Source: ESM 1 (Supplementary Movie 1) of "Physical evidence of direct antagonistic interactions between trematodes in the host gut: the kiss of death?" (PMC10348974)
Source: Supplementary movie ESM 1 of a brief report in Parasitology Research, 2023 (title left out because it states the result).

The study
The authors examine hemiurid trematodes (parasitic flatworms) from the gastrointestinal tract of wild-caught marine fish off New Zealand, and ask whether worms sharing a host interact physically. The main material is preserved worms from the deep-sea grenadier Coryphaenoides subserrulatus.

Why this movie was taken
It is an extra observation from another host. It is the only supplementary file, and the text points to it for Parahemiurus sp. from the fish Seriolella brama, seen during dissection; the file's own caption gives no description. The frames show parts of two worms in one round bright field of view, apparently transmitted light through a microscope eyepiece. No fluorescent marker is mentioned; the yellow-brown colours are not described as reporting anything. Brightness, colour and framing differ between the first and last frames, so focus, lighting or camera position may change. There is one panel, with no labels, clock or scale bar. Frame interval, real duration, magnification and whether the worms are alive are not stated. The file has many repeated frames (about 382 distinct of 1525).

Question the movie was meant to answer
How are the two worms placed relative to each other, what contact is there between them, if any, and does anything change over time?
---

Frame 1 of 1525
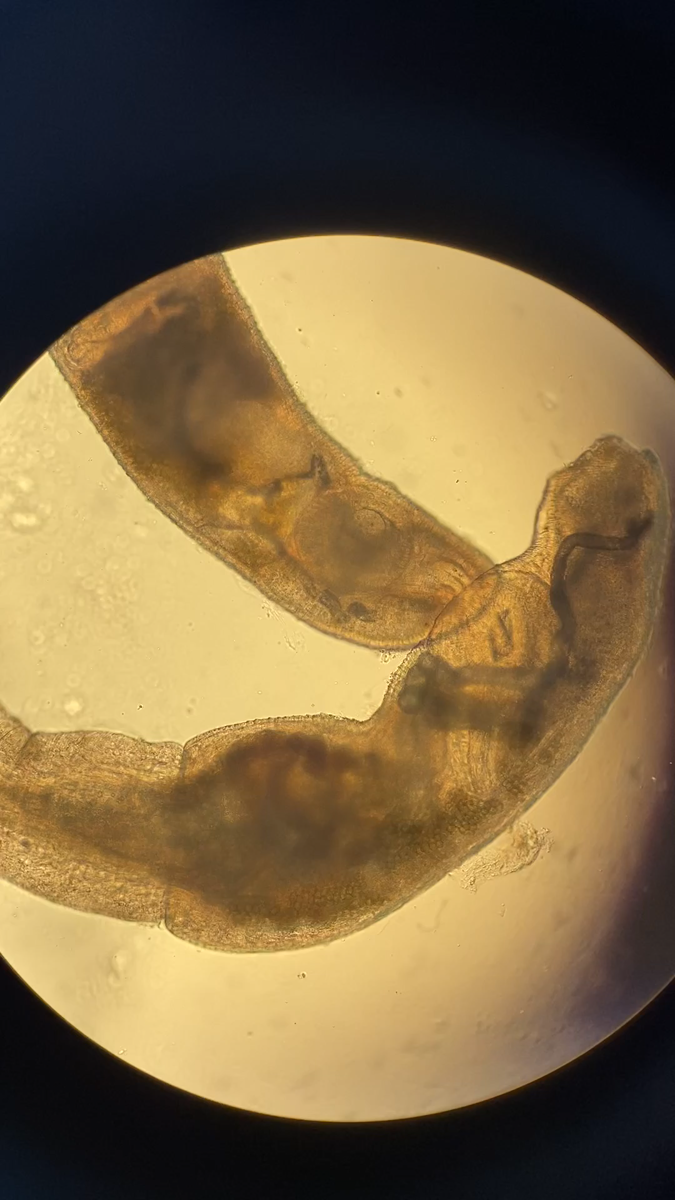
These are two hemiurid flukes, hermaphroditic flatworms that live in the fish gut. A hemiurid feeds through an oral sucker at the front and holds on with a muscular ventral sucker: the cup seals against a surface and its radial muscles contract, lowering the pressure inside. Hemiurids typically also have a retractable tail, the ecsoma. The movie asks whether a sucker built to grip host tissue can also hold another worm.

The lower worm is bent with its concave, probably ventral, side toward its neighbour. Its paler hind part, set off by a sharp fold, is probably the ecsoma, and the finely serrated body margin fits the ridged tegument of Parahemiurus. Fine granules packed in the hindbody may be eggs, which would make it mature; the dark tube in the forebody could be gut or a reproductive duct.

The upper worm tapers into a rounded, cup-like structure on that concave side, most likely the lower worm's ventral sucker, and the outlines of the two bodies cross there. The tapered end is probably the upper worm's forebody, since a round organ resembling a sucker lies just behind it. This arrangement suggests a grip, but one still cannot exclude simple overlap, nor show whether either worm is alive. Joint movement or resistance to pulling apart would support true attachment.

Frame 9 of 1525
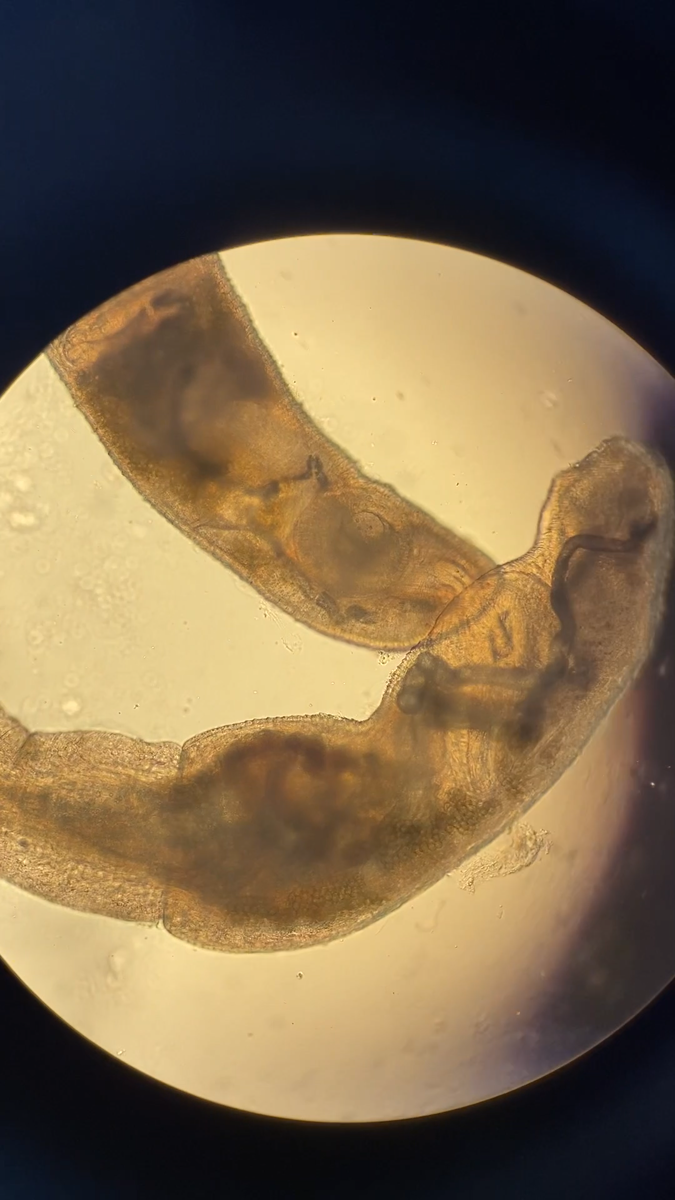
Neither worm visibly moved over this short interval, and the contact between them is unchanged. The upper worm's tapered end still meets the cup of the lower worm, with the same outlines crossing at the rim, and both bodies keep their curvature and width. No contraction wave passes along either body wall, the ecsoma fold stays where it was, and the dark forebody tube keeps its shape. The shadow spreading beside the lower worm's convex side comes from the illumination, not from either animal.

This stillness fits a sucker holding a steady grip, which need not produce visible movement, but it fits two motionless, overlapping worms equally well. So few frames also cannot tell a resting worm from a dead one, since live flukes can pause between contractions. The attachment reading is therefore neither strengthened nor weakened.

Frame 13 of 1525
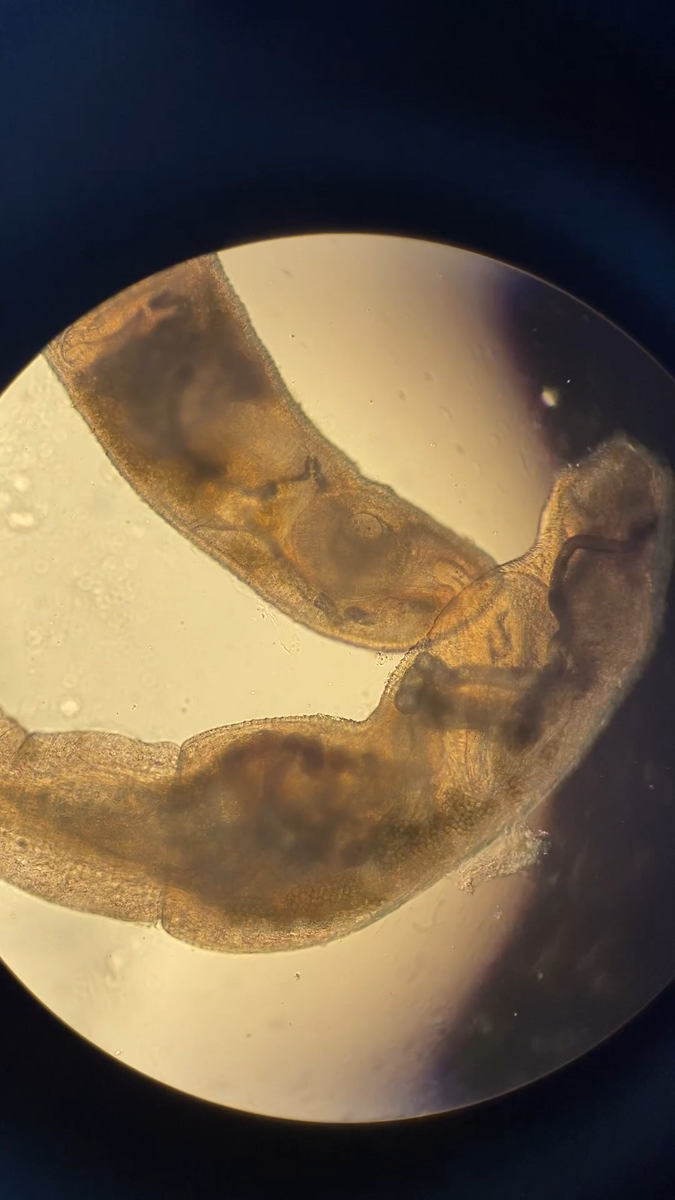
Both worms again hold still, and their contact is unchanged: the upper worm's tapered end stays at the lower worm's cup, with the same crossing outlines at the rim. Neither body shortens, bends or slides, and the lower worm's forebody keeps its shape. The faint marks inside the cup look slightly different, but the shadow now crossing that worm alters contrast, so this cannot be read as sucker muscle contracting.

The oblique light brings out the surface of the lower worm's front end and the ragged material along its convex side, possibly mucus or loosened tegument, though its origin is unclear. A sustained grip would look like this, but so would passive overlap, and there is still no sign of whether either worm is alive.

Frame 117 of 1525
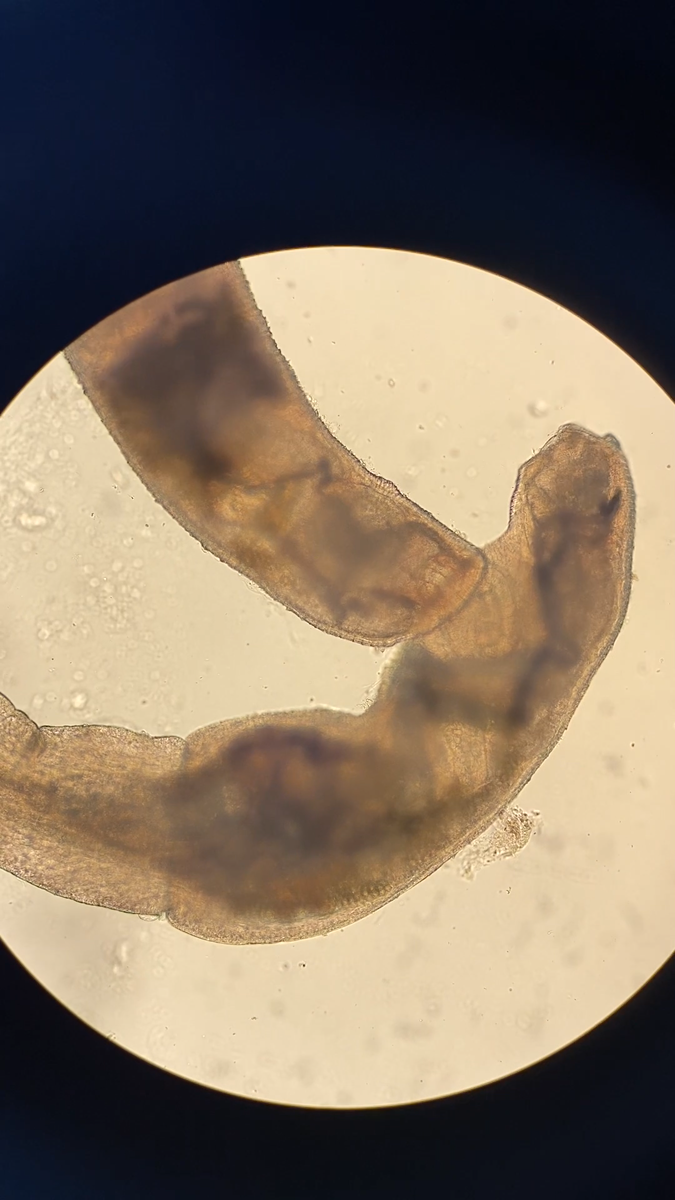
The two worms now move together for the first time. Late in the interval the lower worm's front end swings toward its neighbour by about two-fifths of its terminal sucker's width, and the upper worm's tip draws back with it, so the stretch from forked line to tip shortens by roughly an eighth. The ecsoma junction stays nearly in place and the loose material follows only part of the way, so this is not a drifting view. Longitudinal muscle shortening the upper worm's front, or bending the lower worm's forebody on its concave side, would produce it, so at least one worm is probably alive, although fluid flow could also push free ends.

The upper worm's tip does not slide away; it keeps about the same distance from the lower worm's dark forebody tube as both retreat. A held contact would do this, but a bending neighbour could also push the tip back. The view has also been refocused, softening the whole lower worm: the upper tip is now a crisp margin lying across it, while the cup and its inner marks have blurred. Their disappearance therefore does not show that the sucker let go, and a sealed grip is still unproven.

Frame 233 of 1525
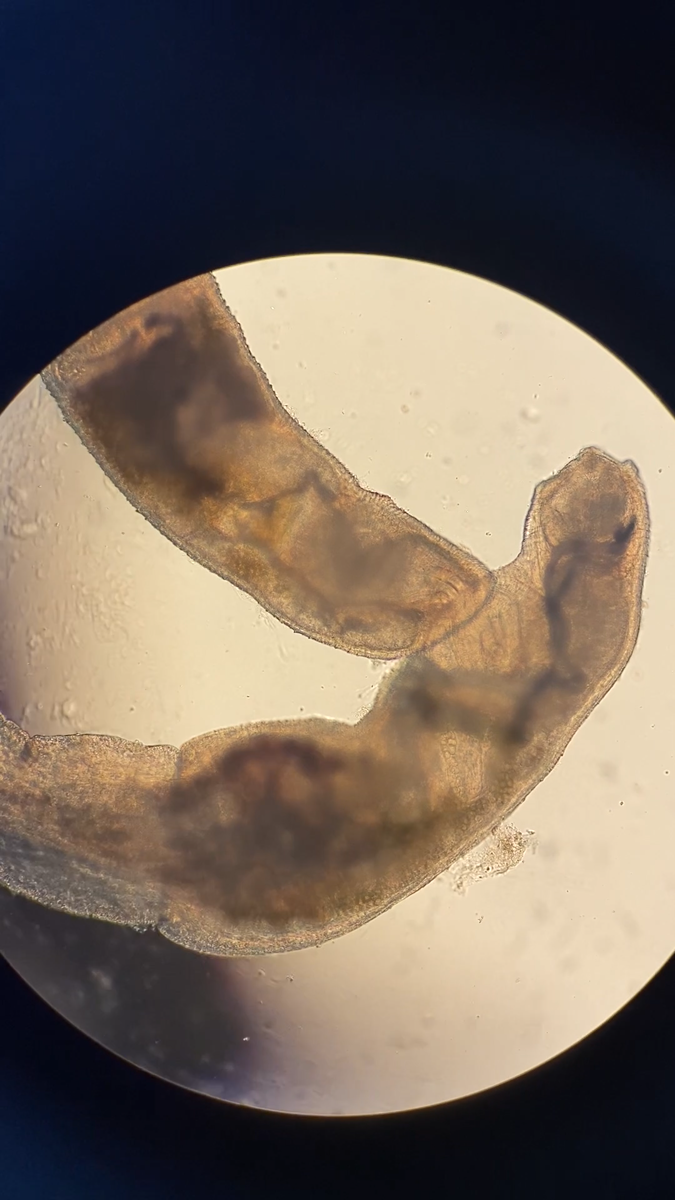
The joint inward movement ends early in this interval and then reverses. The lower worm's forebody swings back out over most of the distance it had come, and the upper worm's tip goes with it, so the stretch from forked line to tip regains most of its lost length. After that both worms nearly hold. The ecsoma junction stays put, which rules out a drifting view, while the loose material on the convex side rides partly with the forebody. Shortening followed by lengthening along the same path looks like muscle contracting and relaxing and is hard to explain by a limp body settling, although changing fluid flow is not excluded.

The upper worm's tip stays against the same part of the forebody throughout, and its more distant trunk moves only slightly, in the same general direction. The front part is therefore what lengthens, either by its own circular muscle or because the tip is carried outward by its neighbour. This joint movement modestly favours attachment, but a pushing contact with friction could also couple the bodies on the way out.

Fine arcs now show inside the tip and in the forebody beside it, possibly sucker muscle or tegumental folds; a sealed rim is still not visible. The dark patch beside the ecsoma is illumination.

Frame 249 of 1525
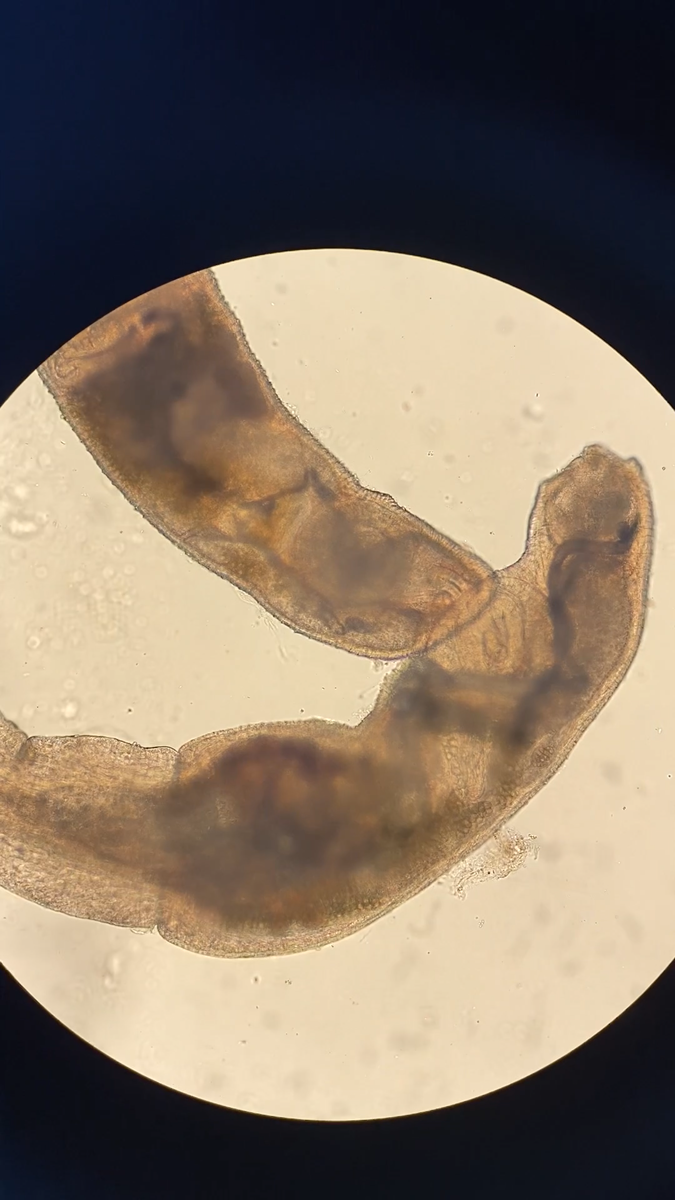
Neither worm visibly moves in this interval. The lower worm keeps its partly relaxed bend, and the upper worm's tip stays across the same part of its forebody, with no pulling, sliding or release. This pause fits a steady grip or passive overlap, so the modest support from their earlier joint shift is not extended.

The lighting has become even, which clarifies the anatomy. The lower worm's hind part is notched on both margins, with a faint line joining the notches and fine lengthwise streaks behind it. This favours a ring-like junction, such as the ecsoma's base, over a simple crease, and the streaks may be longitudinal muscle or tegumental folds. The dark mass in front of the junction persists, so it is dense internal material, probably eggs, reproductive organs or gut contents.

The arcs in the tip and the narrow loops in the forebody beside it also persist. They are therefore probably real tissue, but they do not form a recognisable sealed sucker rim.

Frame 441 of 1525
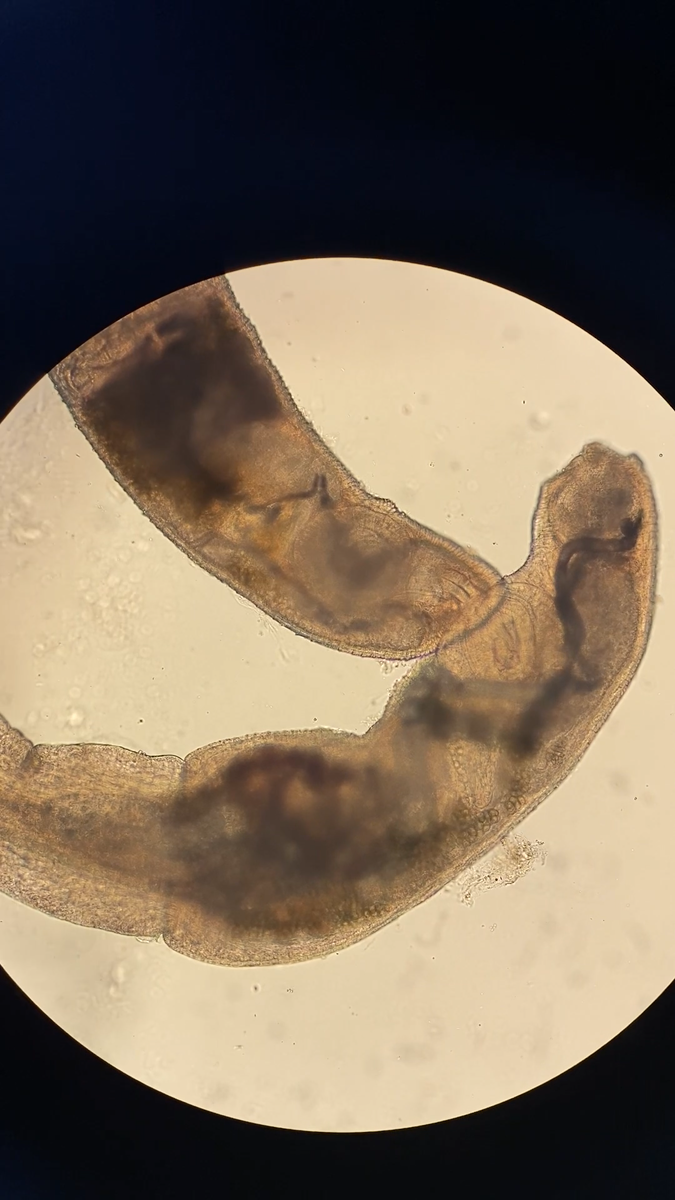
The two worms repeat their joint movement on a smaller scale. Early in the interval the lower worm's front end swings toward its neighbour by about a fifth of its terminal sucker's width while the upper worm's tip draws back, shortening the stretch from forked line to tip by about a twelfth. Both then move out again within a similar time, and the lower forebody drifts slowly inward for the rest. The ecsoma junction barely shifts, so this is not drift. A second in-and-out stroke points to active muscle more than to settling or chance flow. The gap between tip and dark cord widens a little at the height of the stroke and then returns, as stretchy tissue in a held contact would do, though slight slipping and re-covering is possible.

Sharper focus shows the dark forebody tube as one sinuous cord ending in a hook just behind the terminal, probably oral, sucker. In Parahemiurus merus the uterus and male duct join in a long, narrow sac that runs dorsal to the ventral sucker to a pore beneath the oral sucker (PMC9741374), which suits the cord's shape and course. The hook, however, lies toward the convex side, awkward for a ventral pore if that side is dorsal, so a dark gut branch remains possible. The cord shows no peristaltic wave, and the upper worm's dark forked line also keeps its shape.

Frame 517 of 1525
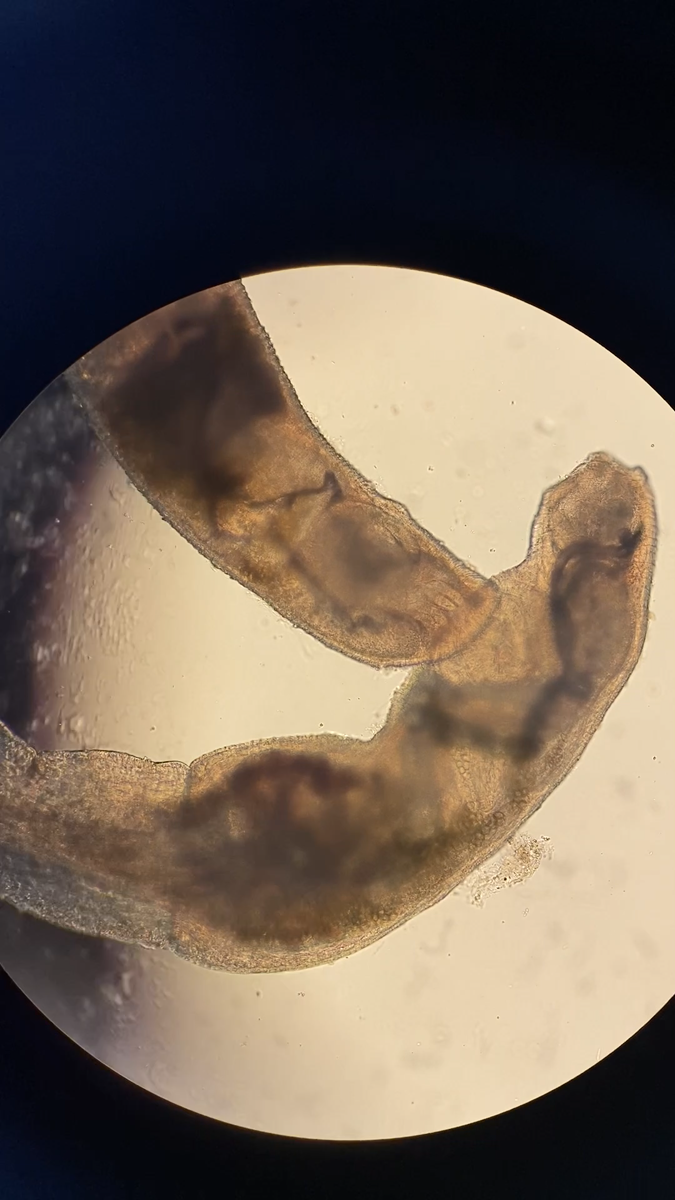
The worms draw together once more. The upper worm's tip retracts and the lower worm's forebody swings inward and toward its own hindbody, so the stretch from forked line to tip shortens by about a tenth. The upper worm's trunk shifts mainly sideways and the ecsoma junction stays put, so the shortening lies in the upper worm's front part. Slow longitudinal muscle contraction would do this. The lower worm's front end reaches its innermost position first and has begun to ease out while the tip is still drawn back, so the two bodies are coupled but not rigidly. Either worm may be driving, and a pushing neighbour with friction is not excluded, but another stroke of the same kind makes passive slumping unlikely.

Neither worm pulls free and no contraction wave appears. The loops in the lower worm's forebody blur as the contact is drawn in, although the ecsoma junction stays equally sharp. The contact region has therefore probably moved out of the focal plane, in depth as well as sideways, which would happen if the tip lifted or tilted it. Because they leave focus, the fading loops cannot show a sucker relaxing, and the sealed rim that would prove suction remains unseen.

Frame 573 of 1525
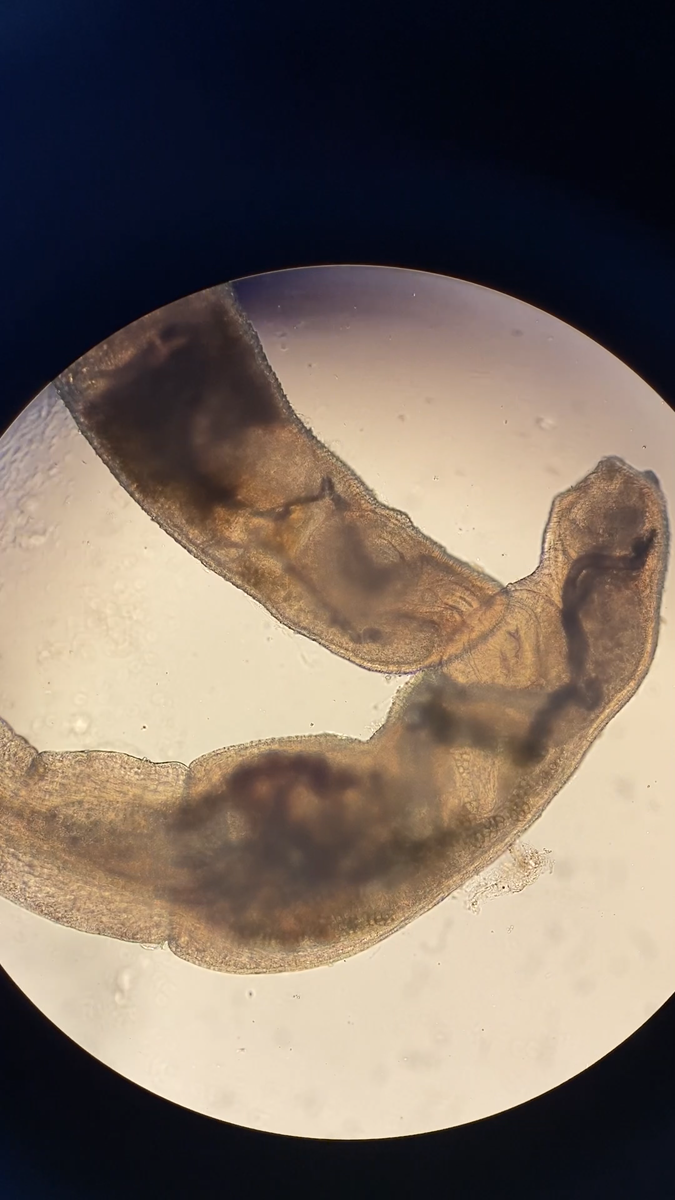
The inward stroke now reverses: the lower worm's forebody straightens outward and the upper worm's tip goes out with it, so the stretch from forked line to tip regains nearly all the tenth it had lost. The upper worm's trunk shifts mainly sideways, and the ecsoma junction holds still while the loose material rides a little way with the forebody, so neither drift nor a change of magnification explains this. Relaxing longitudinal muscle, with circular muscle squeezing the front out again, would do so.

The contact holds throughout, which fits attachment, but the outward half of a stroke tests grip poorly: the upper worm could be extending and pushing, or its neighbour could be straightening and drawing a held tip out.

The lower worm's sinuous cord and the fine arcs on both sides of the crossing outline become clearer again as the forebody returns, while the ecsoma's sharpness does not change. This fits the contact tissue coming back into the focal plane. The arcs could be sucker muscle or tegument folded by suction, but no sealed rim is resolved.

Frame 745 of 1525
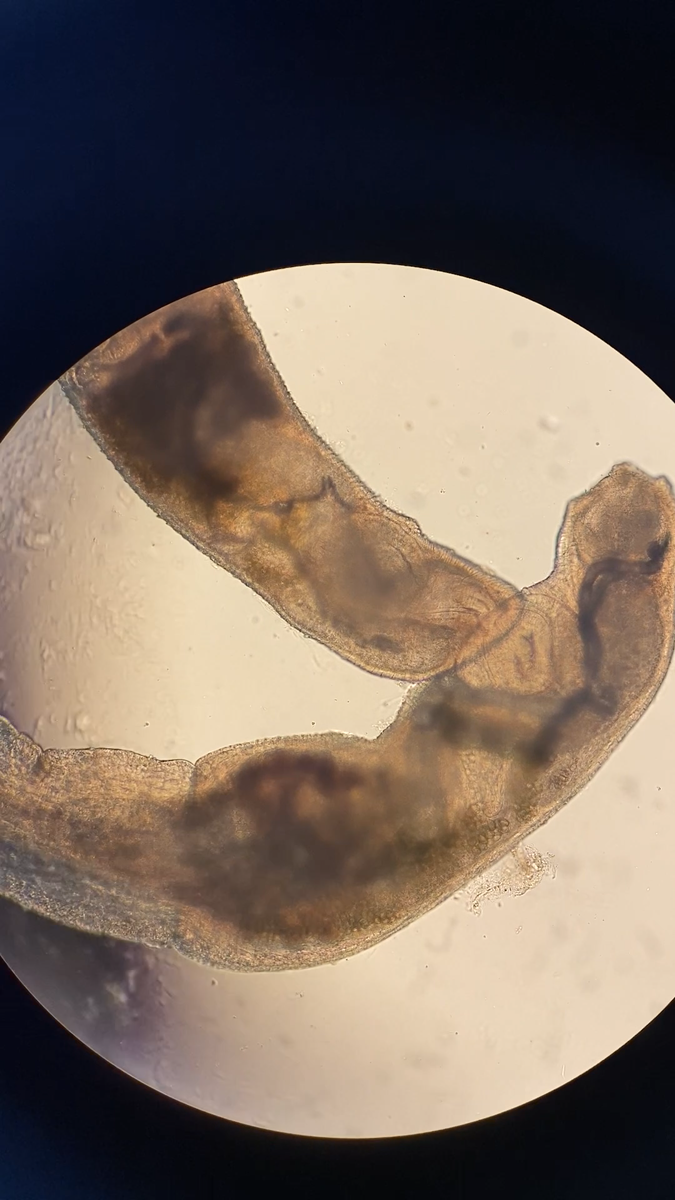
The pair makes another small in-and-out stroke. The lower worm's front end bends in toward the upper worm, then swings outward past its starting posture, and the upper worm's tip moves with it both ways: the stretch from forked line to tip first shortens by about a fifteenth, then ends about 7% longer than it began. The ecsoma junction hardly shifts and the loose material barely moves, so this is probably muscle contracting and then relaxing. Repeated local reversals fit live muscle much better than slow slumping, and fluid flow would have to reverse each time to imitate them.

The upper worm's tip ends farther out with that forebody and keeps almost the same place beside the sinuous cord, while its dark forked line stays put. Retreating together and then being drawn out together is what a tip held by a sucker would do, so attachment gains some support. The upper worm could still have shortened and extended itself, with friction keeping the bodies together, and no sealed rim or sudden release is visible.

The streaks behind the ecsoma junction stand out only because the light has become oblique.

